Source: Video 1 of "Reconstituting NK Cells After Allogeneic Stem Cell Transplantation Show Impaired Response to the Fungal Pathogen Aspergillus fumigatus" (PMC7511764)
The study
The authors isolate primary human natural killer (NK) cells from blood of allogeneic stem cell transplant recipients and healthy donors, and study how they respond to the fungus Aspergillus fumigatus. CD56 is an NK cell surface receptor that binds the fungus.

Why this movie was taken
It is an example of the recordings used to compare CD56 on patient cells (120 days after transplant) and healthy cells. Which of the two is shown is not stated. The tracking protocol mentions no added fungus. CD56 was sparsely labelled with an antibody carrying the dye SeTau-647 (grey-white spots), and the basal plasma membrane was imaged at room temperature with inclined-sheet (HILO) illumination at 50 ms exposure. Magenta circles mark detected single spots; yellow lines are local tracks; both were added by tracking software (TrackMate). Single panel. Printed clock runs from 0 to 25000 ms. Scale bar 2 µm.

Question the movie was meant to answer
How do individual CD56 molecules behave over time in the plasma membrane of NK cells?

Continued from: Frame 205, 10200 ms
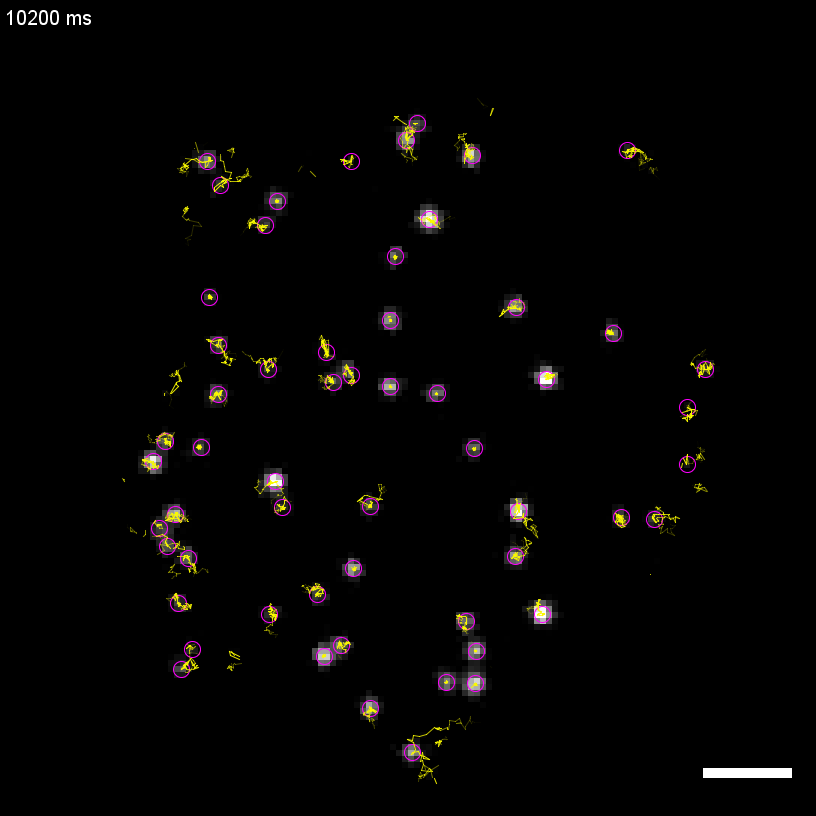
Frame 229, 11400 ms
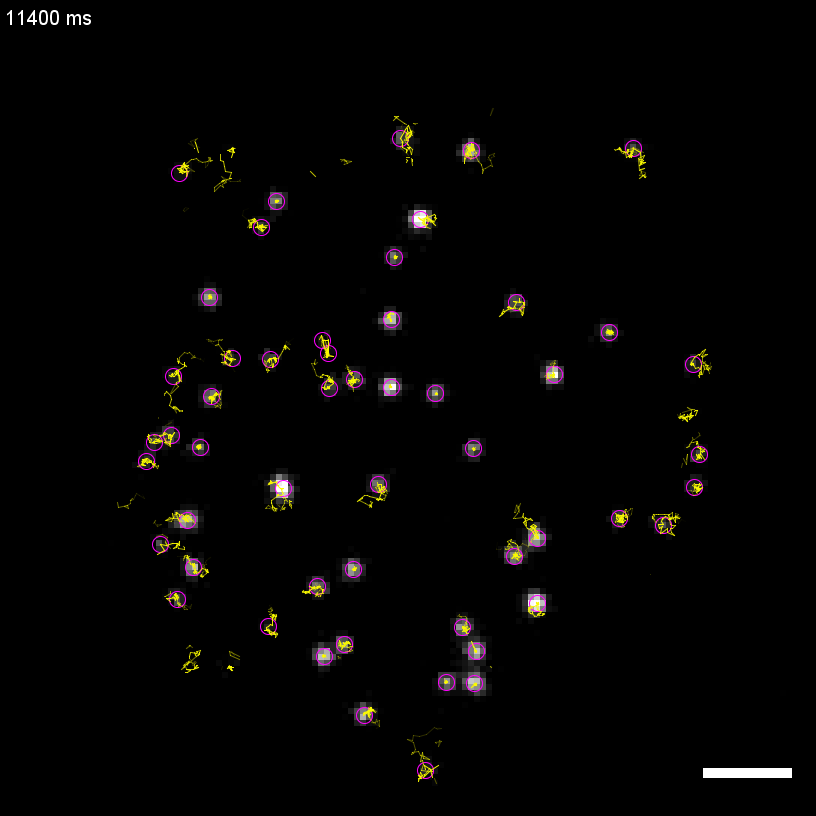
CD56 shows a run-and-pause pattern again, and a lingering encounter ends in overlap. In the left interior, a dim mobile molecule stays within about 0.6 µm of a bright one until 11000 ms, then they blend by 11200 ms. They remain one bright image at 11400 ms, too short a time to show binding. In the lower right interior, a bright molecule stays near one spot until about 10800 ms, then moves roughly 0.7 µm, mostly in the last 0.6 s, beside a neighbour that barely shifts. This again suggests restraint acting locally rather than membrane flow.

The molecule that ran leftward along the lower margin now changes direction, ending about 0.5 µm away, further outward and slightly back, which further weakens directed transport. The central held spot brightens and dims repeatedly without moving, and a fixed left-side molecule brightens about fourfold in place, favouring dye fluctuation over receptor recruitment. Several upper left and lower left margin spots are no longer detected, through bleaching, blinking or defocus. The anchored interior molecules and lower group core still hold, now for about 11 s.

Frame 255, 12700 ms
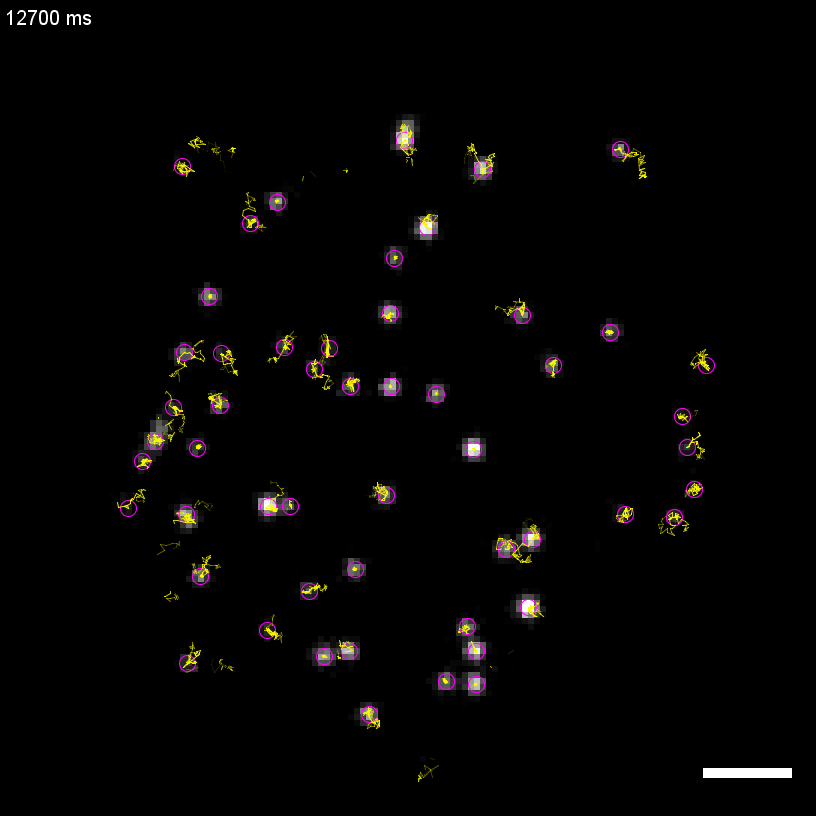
CD56 molecules in the left interior again meet without fusing into a lasting unit. Their blended image holds until about 11850 ms, resolves into two spots roughly 0.5 µm apart by 12050 ms, blurs together near 12500 ms and is resolved again by 12700 ms. Repeated return suggests a shared confining patch or weak, reversible contact; chance is still possible.

At the lower group, the mobile upper member partly blends with its fixed neighbour around 12050 to 12250 ms, then separates to about 0.6 µm while the core stays put, so the held molecule does not capture it.

An anchored molecule right of the cell centre brightens sharply between 11850 and 12050 ms and stays bright without moving. No resolved molecule approaches it, so dye recovery is likelier than recruitment, although arrival of a dark or undetected partner cannot be excluded. A spot farther right dims after 12500 ms, probably through dye loss or blinking. The firmly held subset persists for nearly 13 s.

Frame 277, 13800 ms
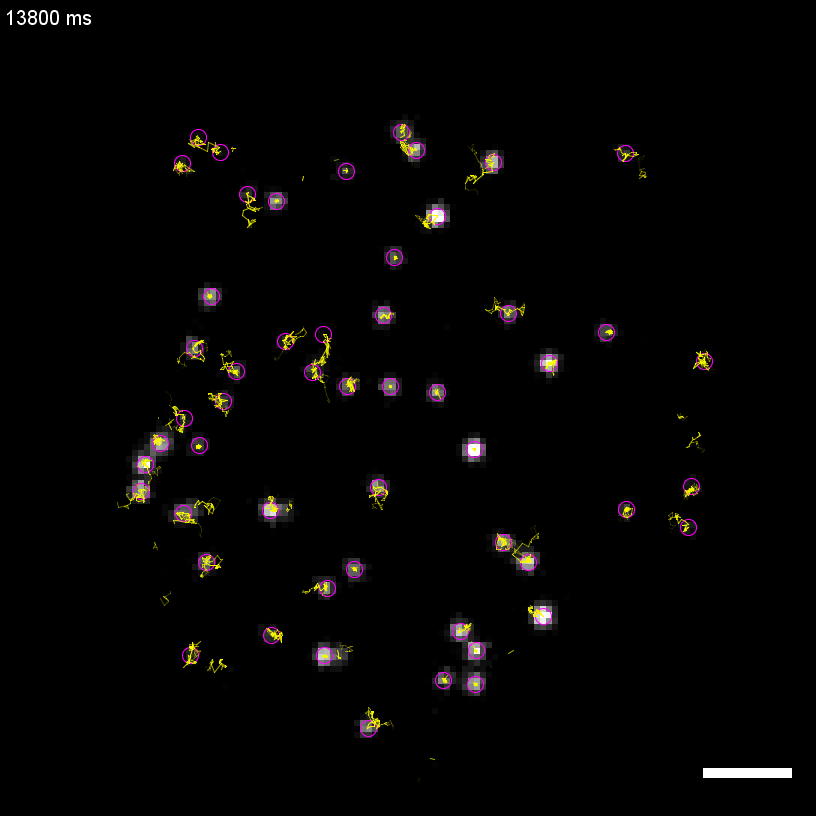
CD56 molecules pass close to one another without sticking. In the lower right interior, two molecules about 0.6 µm apart converge by 12900 ms, blend at 13050 ms and are resolved again by 13250 ms. One ends roughly 0.7 µm from the other, displaced toward the lower margin, while its neighbour shifts little. Such a brief meeting fits independent diffusion better than stable binding. The elongated image at the upper margin likewise resolves into two.

The left interior pair instead blends from 13050 ms and remains one image, still elongated at 13800 ms, so both molecules are probably present but too close to resolve. Their repeated return keeps a shared confining patch plausible.

The anchored molecule right of the centre stays bright and still. The one farther right, apparently the molecule that dimmed, brightens again in place, favouring blinking over the dye loss I suggested. Two right-margin spots vanish, through blinking, bleaching or defocus. The lower group core remains held for nearly 14 s.

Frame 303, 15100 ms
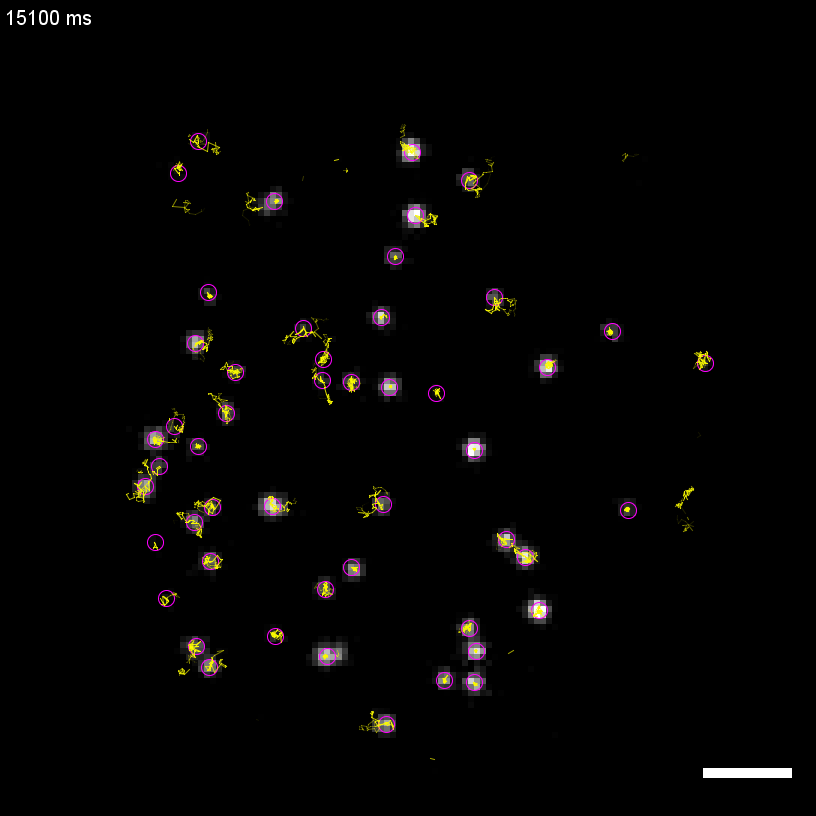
One long-held CD56 molecule loses its label without leaving its place. Right of the central held spot, an anchored molecule keeps a steady brightness until about 13900 ms, then goes dark within one 50 ms exposure. From about 14600 ms a faint trace, under a tenth of its displayed brightness, shows within about 0.05 µm of the old position. A single drop from a steady level is what bleaching of one dye would produce, and the trace suggests that a residual emitter is still tethered there; departure of the receptor fits less well.

The bright upper-central molecule drifts about 0.25 µm, lingers from 14250 to 14900 ms, then shifts about 0.3 µm by 15100 ms. This repeats its earlier pause-and-shift behaviour, consistent with hops between actin-bounded patches, although chance steps remain possible. A neighbour near the upper margin moves roughly 0.7 µm, mostly before 14250 ms, then slows.

The left interior pair resolves to about 0.5 µm at 14450 and 14900 ms, blending in between and again by 15100 ms; both molecules therefore persist without locking together. The upper-margin pair blends into one image, so binding is unproven. Three right-margin spots vanish, through bleaching, blinking or defocus. The lower group core holds for about 15 s.

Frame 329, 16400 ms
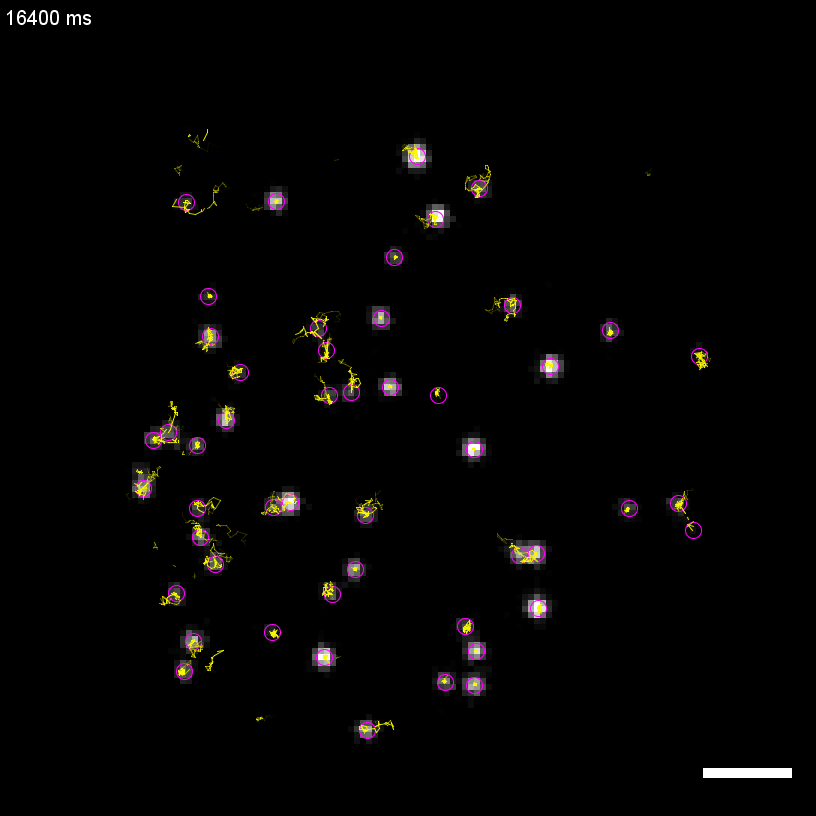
CD56 pairs keep separating, now with a clear example of brightness caused by overlap. At the left margin, one bright image at 15550 ms splits into two dimmer spots by 15950 ms, which remain about 0.4 µm apart. The left interior pair likewise starts to part after 16200 ms, reaching roughly 0.35 µm. The lower-centre pair instead collapses into one compact image by 15300 ms and stays so for about a second; a shared patch or weak contact would fit, but binding is unproven.

The bright upper-central molecule shifts about 0.4 µm by 15750 ms, then lingers, again like a hop between actin-bounded patches, though chance steps could do the same.

At the upper margin the outermost CD56 now lies about 1.4 µm inside its starting limit, while the held molecules nearby have not moved. Slow retraction or lifting of that edge is likelier than drift of the cell, though loss of outer labels is not excluded.

The faint trace right of the central held spot disappears around 15950 ms and returns in place, as a residual dye on a tethered receptor would. A right-margin molecule reappears near its previous track, favouring blinking or refocus over bleaching. The lower group core stays held beyond 16 s.

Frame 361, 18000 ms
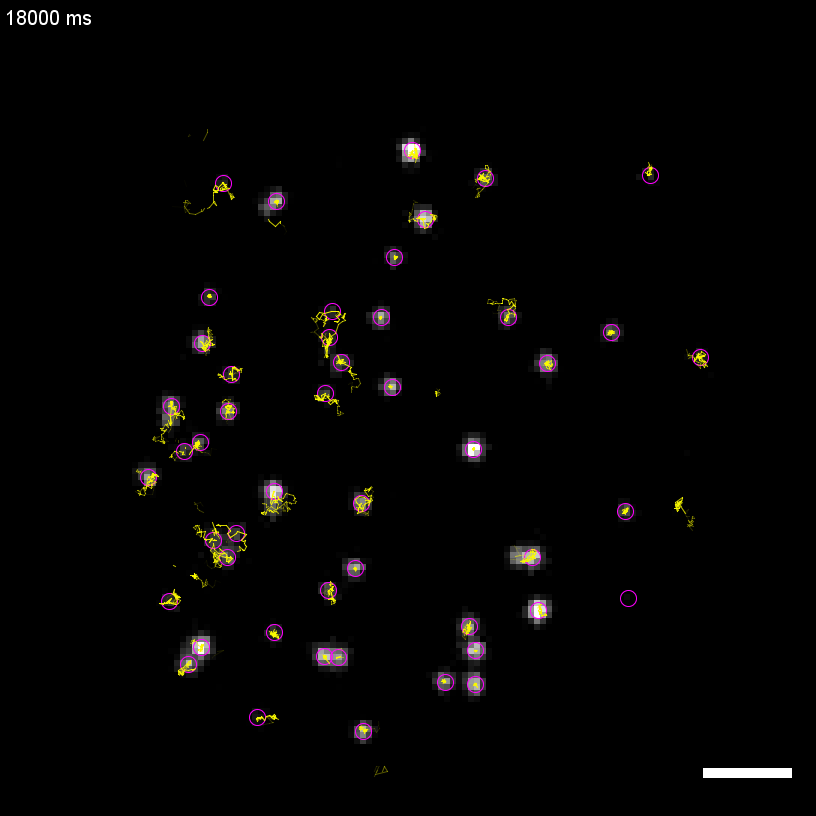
CD56 keeps mixing free travel with firm restraint, and its compact bright images again prove separable. Near the lower margin, one bright image, probably the lower-centre pair that had collapsed, elongates by 17450 ms. It then resolves into two dimmer spots about 0.3 µm apart, one still at the old position. That fits one held molecule with a loosely confined neighbour better than a stable complex.

In the upper left, a dim molecule travels about 0.9 µm, mostly after 17200 ms, although detection lapses beforehand. In the left interior, another creeps about 0.7 µm over the interval while the central held spot, a micrometre or so away, stays put. This contrast again favours local restraint over membrane flow.

The left interior pair blends by 17750 ms, and three molecules crowd at the lower left; neither shows binding. Beside the central held spot, the faint trace of the bleached molecule flickers on briefly in place, so whatever still emits there remains tethered. The lower group core remains held for about 18 s.

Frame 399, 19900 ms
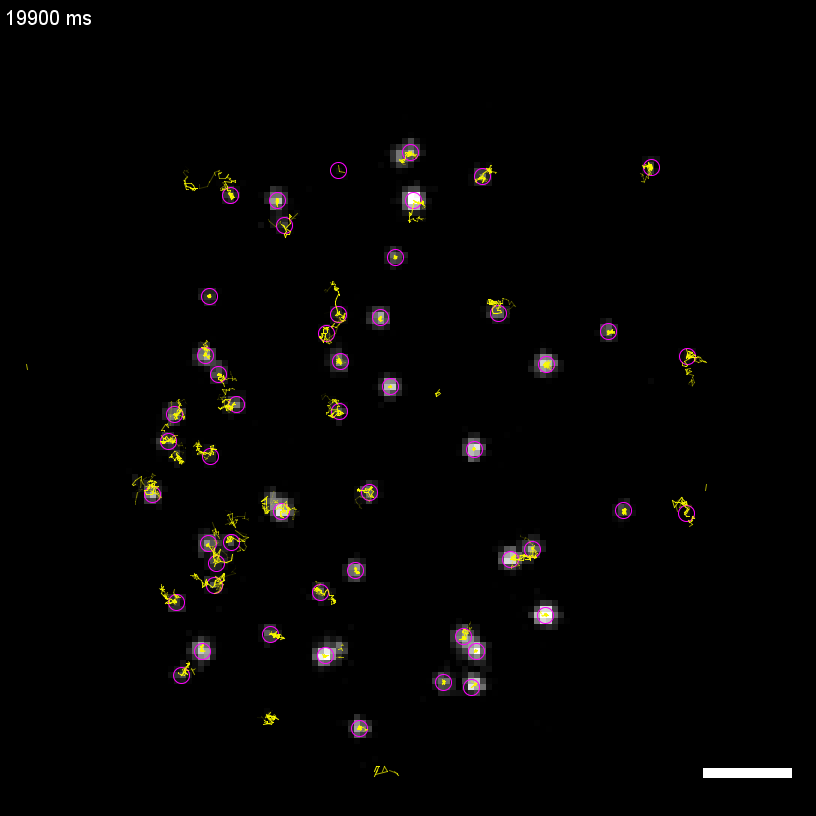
CD56 close pairs loosen in several places at once, so most doubled images again look like encounters rather than stable complexes. At the left margin, an elongated image resolves into two molecules by 18950 ms, which end about 0.6 µm apart. In the lower right interior, another pair stays blended until at least 19600 ms, then resolves to roughly 0.5 µm. The left interior pair parts by about the same distance at 19250 ms but overlaps again by 19600 ms, keeping a shared confining patch or weak contact plausible.

The upper left molecule that ran 0.9 µm now shifts only about 0.3 µm, another pause after travel. A bright upper-central molecule instead moves nearly 0.5 µm, mostly late, brightening as it goes; dye fluctuation or an unresolved companion could explain that.

Beside the central held spot, only the faint trace flickers on in place around 18950 to 19250 ms. The firmly held interior molecules and lower group core remain anchored for nearly 20 s.

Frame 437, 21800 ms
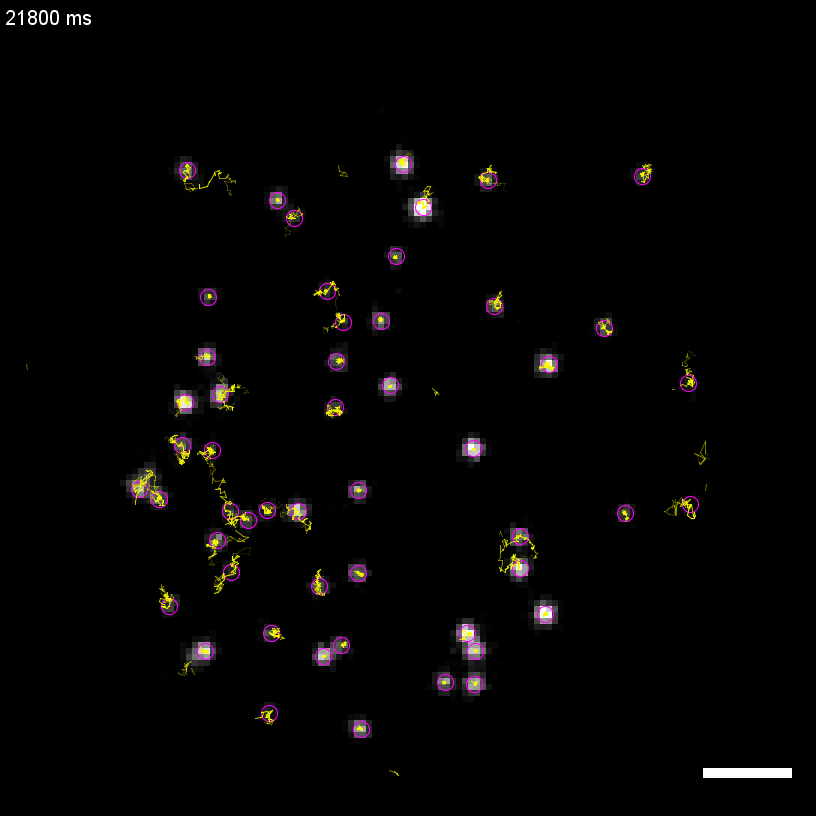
CD56 encounters keep dissolving, and the left interior pair now makes its longest clear separation of recent seconds. After overlapping on and off until about 20500 ms, its molecules resolve by 20550 ms and stay mostly separate, ending roughly 0.7 µm apart. This weakens a tight shared confining patch, although weak contact or a wider compartment could still bring them back together.

In the lower right interior, another pair moves close together and apart again, ending about 0.7 µm apart in a different orientation, as independent local diffusion would produce. The lower-centre pair resolves again, about 0.5 µm apart. At the upper margin, two molecules instead merge into a compact image by 20200 ms that is still single at 21800 ms; this longer overlap permits binding but does not prove it.

A lower group member brightens in place, probably through dye fluctuation. Its anchored neighbours still hold within about 0.1 µm, now for nearly 22 s.

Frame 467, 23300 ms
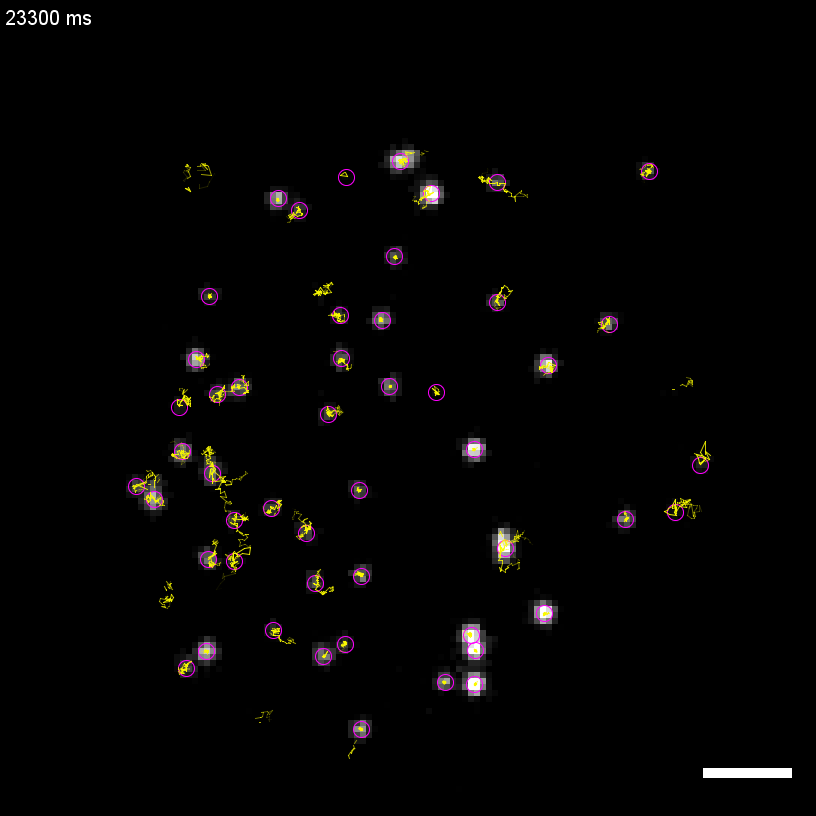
CD56 encounters again prove mostly reversible, while two new overlaps form. At the upper margin, the image that had stayed compact since about 20200 ms is elongated by 23300 ms, so the binding I left open now looks less likely. On the left, another blended image resolves into two molecules about 0.5 µm apart by 23050 ms.

Elsewhere in the left interior, a mobile molecule climbs roughly 0.8 µm toward a slower neighbour and overlaps it by 23300 ms. The lower right pair draws together mainly after 22550 ms, leaving one elongated image. Random diffusion could bring either pair together, and neither has overlapped long enough to suggest binding.

In the lower group, one member dims by 22550 ms and recovers, while another brightens; both stay essentially in place. The faint trace beside the central held spot also shows again by 23050 ms, within about 0.05 µm of the position it has marked since the label was lost. These changes favour dye fluctuation on restrained receptors, with the group's core now held for about 23 s.

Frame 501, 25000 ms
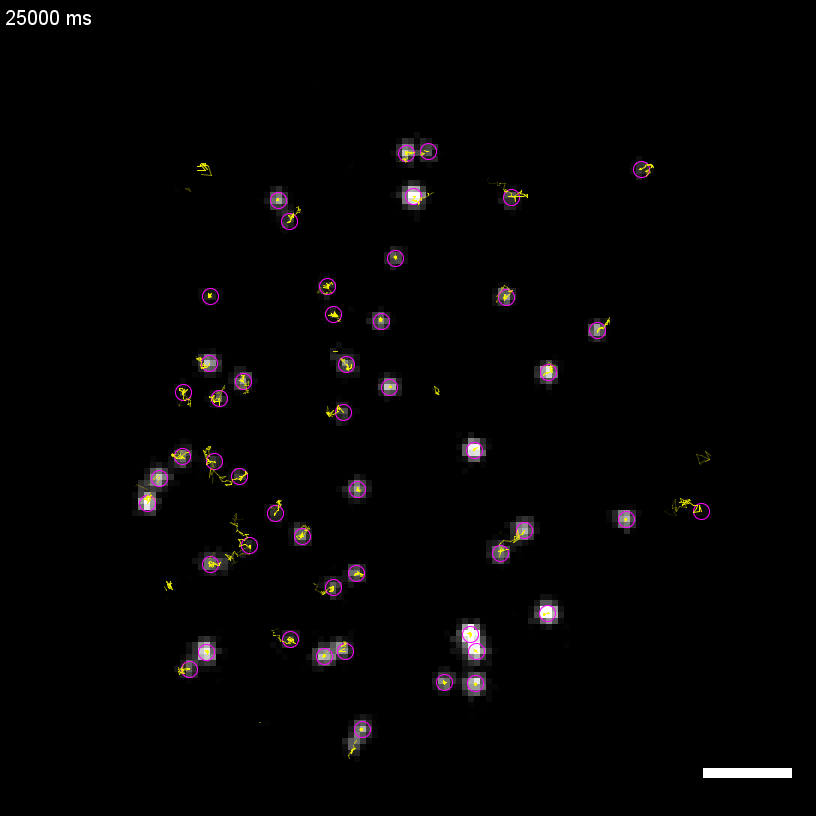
CD56 ends the recording as it began, with firmly held molecules among others that wander and meet reversibly. All three overlaps noted at 23300 ms come apart. The left interior pair resolves by 23850 ms, and the upper-margin and lower right pairs by 24700 ms, ending about 0.5 to 0.7 µm apart. None therefore shows stable binding. The bright upper-central molecule drifts about 0.4 µm gradually, without the pause-and-shift pattern I likened to hops, so ordinary slow diffusion explains this stretch as well.

One lower group member dims in place between 23850 and 24150 ms, and the faint trace beside the central held spot flickers on briefly, again fitting dye fluctuation on restrained receptors. The core remains held for 25 s. The upper limit of labelled CD56 stays about 1.4 µm inside where it began, so that edge did not spread out again.

Overall, CD56 is dispersed, with local restraint, probably by actin or binding partners, although adhesion to the glass remains possible. Distinguishing these would need actin perturbation or a glass-adhesion control.

